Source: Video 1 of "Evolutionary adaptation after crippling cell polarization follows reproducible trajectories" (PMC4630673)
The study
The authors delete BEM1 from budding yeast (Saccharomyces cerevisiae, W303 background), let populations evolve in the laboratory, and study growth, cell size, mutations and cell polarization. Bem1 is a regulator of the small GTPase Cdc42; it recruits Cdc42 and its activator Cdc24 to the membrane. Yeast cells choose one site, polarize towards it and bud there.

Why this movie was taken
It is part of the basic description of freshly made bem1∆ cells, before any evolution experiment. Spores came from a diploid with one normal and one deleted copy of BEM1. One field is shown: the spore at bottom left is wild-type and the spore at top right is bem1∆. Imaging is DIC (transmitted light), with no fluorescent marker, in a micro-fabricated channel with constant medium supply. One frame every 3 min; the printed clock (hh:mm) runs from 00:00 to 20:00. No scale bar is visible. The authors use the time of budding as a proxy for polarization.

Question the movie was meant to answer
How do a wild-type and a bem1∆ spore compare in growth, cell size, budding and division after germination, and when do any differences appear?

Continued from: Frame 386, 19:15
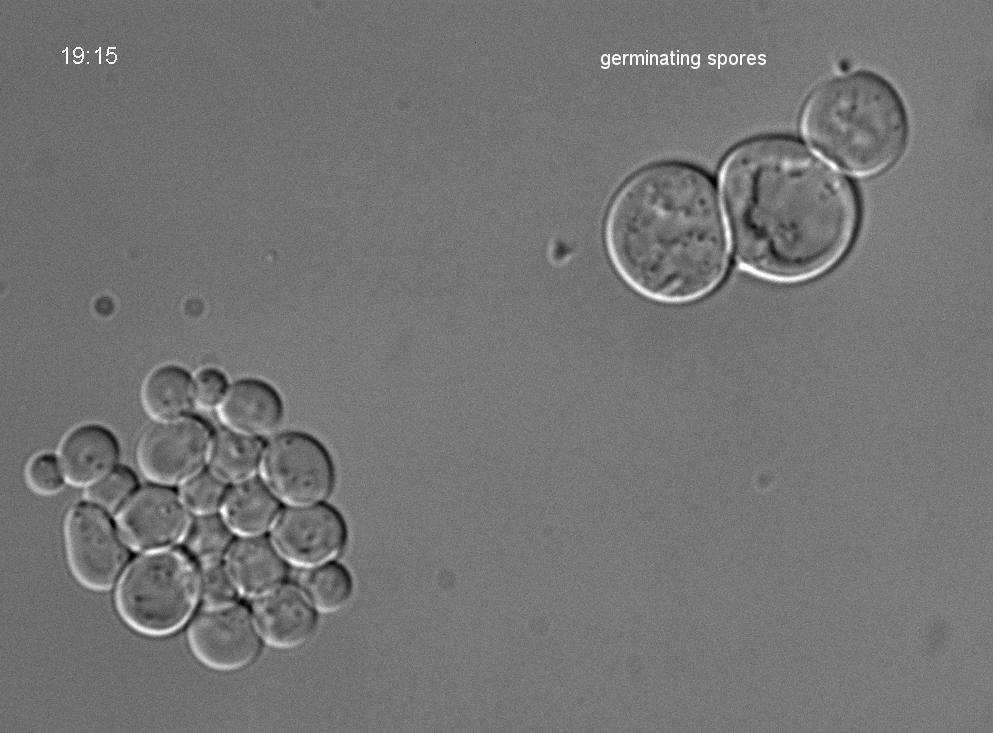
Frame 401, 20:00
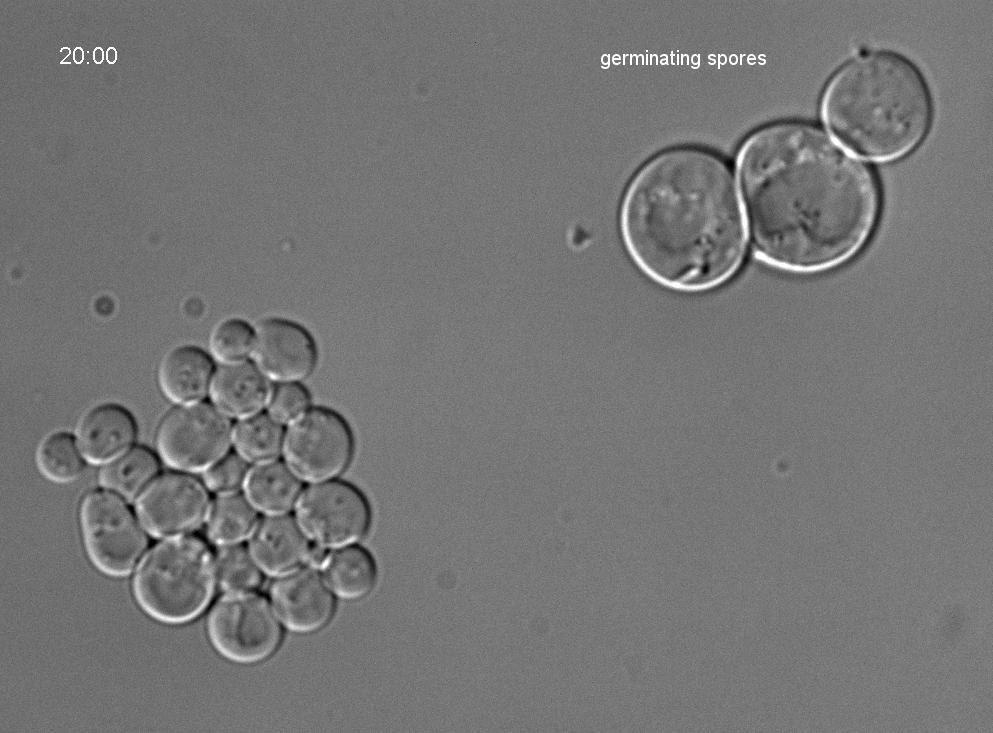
The wild-type lineage is still partitioning its growth into new buds, while the bem1∆ lineage enlarges its three existing bodies without a new one. Wild-type goes from about 21 visible bodies to about 24. A small bud comes into view among the outermost cells at 19:36, and a very small one grows in a crevice at the cluster's edge by 19:54-20:00; the third gain may be a body uncovered when crowded cells were pushed outward at 19:24-19:30.

The bem1∆ bodies each widen by only about 3-5%. The newest bud no longer clearly outpaces its parent, so secretion is probably less focused on it, though DIC cannot show whether it has divided. In the parent, a large smooth region, almost certainly vacuole, fills much of the cell and presses the granular cytoplasm toward the edge.

Treating all bodies as spheres, the three bem1∆ bodies hold about as much total volume as the whole wild-type cluster, or somewhat more (roughly 1-1.4 times). In this pair, the bem1∆ lineage therefore falls behind mainly in turning growth into buds, consistent with slow polarization. The visible vacuoles mean that biosynthesis is less equal than volume suggests, and delayed Start could contribute.

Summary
Budding yeast must focus active Cdc42 at one membrane site to turn growth into a bud, and Bem1 helps build that focus. Both spores swelled slowly in all directions and were still round and unbudded at 04:57; the wild-type spore, slightly smaller at first, swelled faster and had about caught up by then. The wild-type cell tapered only minutes before its first bud at 06:54-06:57; the bem1∆ cell tapered from about 08:03 and budded at about 08:42-08:48. The wild-type lineage then kept directing growth into buds while its founder stayed nearly constant in size, reaching four bodies by 12:42, seven by 14:33 and about 24 at 20:00. Both bem1∆ bodies instead kept swelling, with prominent vacuoles, until the original mother budded at 17:48-17:54. That bud grew fast and its parent nearly stopped, so secretion could still be focused. The slow step was therefore probably establishing a site, although DIC shows neither Cdc42 nor cell-cycle stage, and late Start could contribute.

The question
The movie answers partly: the difference in this pair is clear, but there is one spore per genotype. Early on (00:00-04:57) both enlarge without polarizing, the wild-type spore by about 18% in diameter and the larger bem1∆ spore by about 8%, a difference that starting size or germination stage could explain. The first difference in budding is a delay of about one and three quarter hours (06:57-08:45), which germination variability alone could produce. The stronger difference follows: the next wild-type bud appears about two and a half hours after the first, the next bem1∆ bud about nine hours after. At 20:00 there are about 24 wild-type bodies against three much larger bem1∆ ones. Division itself is unresolved, because DIC cannot show cytokinesis, and causation needs many spores.

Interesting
1. The bem1∆ lag worsens: its first bud is about 1.75 h later than wild-type, but its next takes about 6.5 h longer than the wild-type lineage's next. Inherited Bem1 may be diluted by growth, or larger cells may polarize less easily. Low to moderate confidence. Test: follow Bem1-GFP inherited from the diploid, and deplete Bem1 acutely in cells of different sizes.

2. Three bem1∆ bodies hold about as much volume as the whole wild-type cluster, or somewhat more, suggesting that growth continues while budding stalls. Moderate confidence for volume, lower for biosynthesis, since volumes assume spheres and large vacuoles are visible in the bem1∆ cells. Test: measure dry mass and vacuole volume, with Whi5 and nuclear markers to separate late Start from failed polarization.

3. A projection beside the bem1∆ neck (about 11:30-12:00) never expanded, and the later bud arose far away, unlike the axial pattern expected of haploids with working BUD4 (PMC7328677, PMC10579396). The projection may be an abandoned polarity site or a wall deformation, and the axial cue may have faded. Low confidence. Test: image active Cdc42 (Gic2-PBD reporter) with septins, and repeat in rsr1∆ bem1∆ cells if they can be recovered.

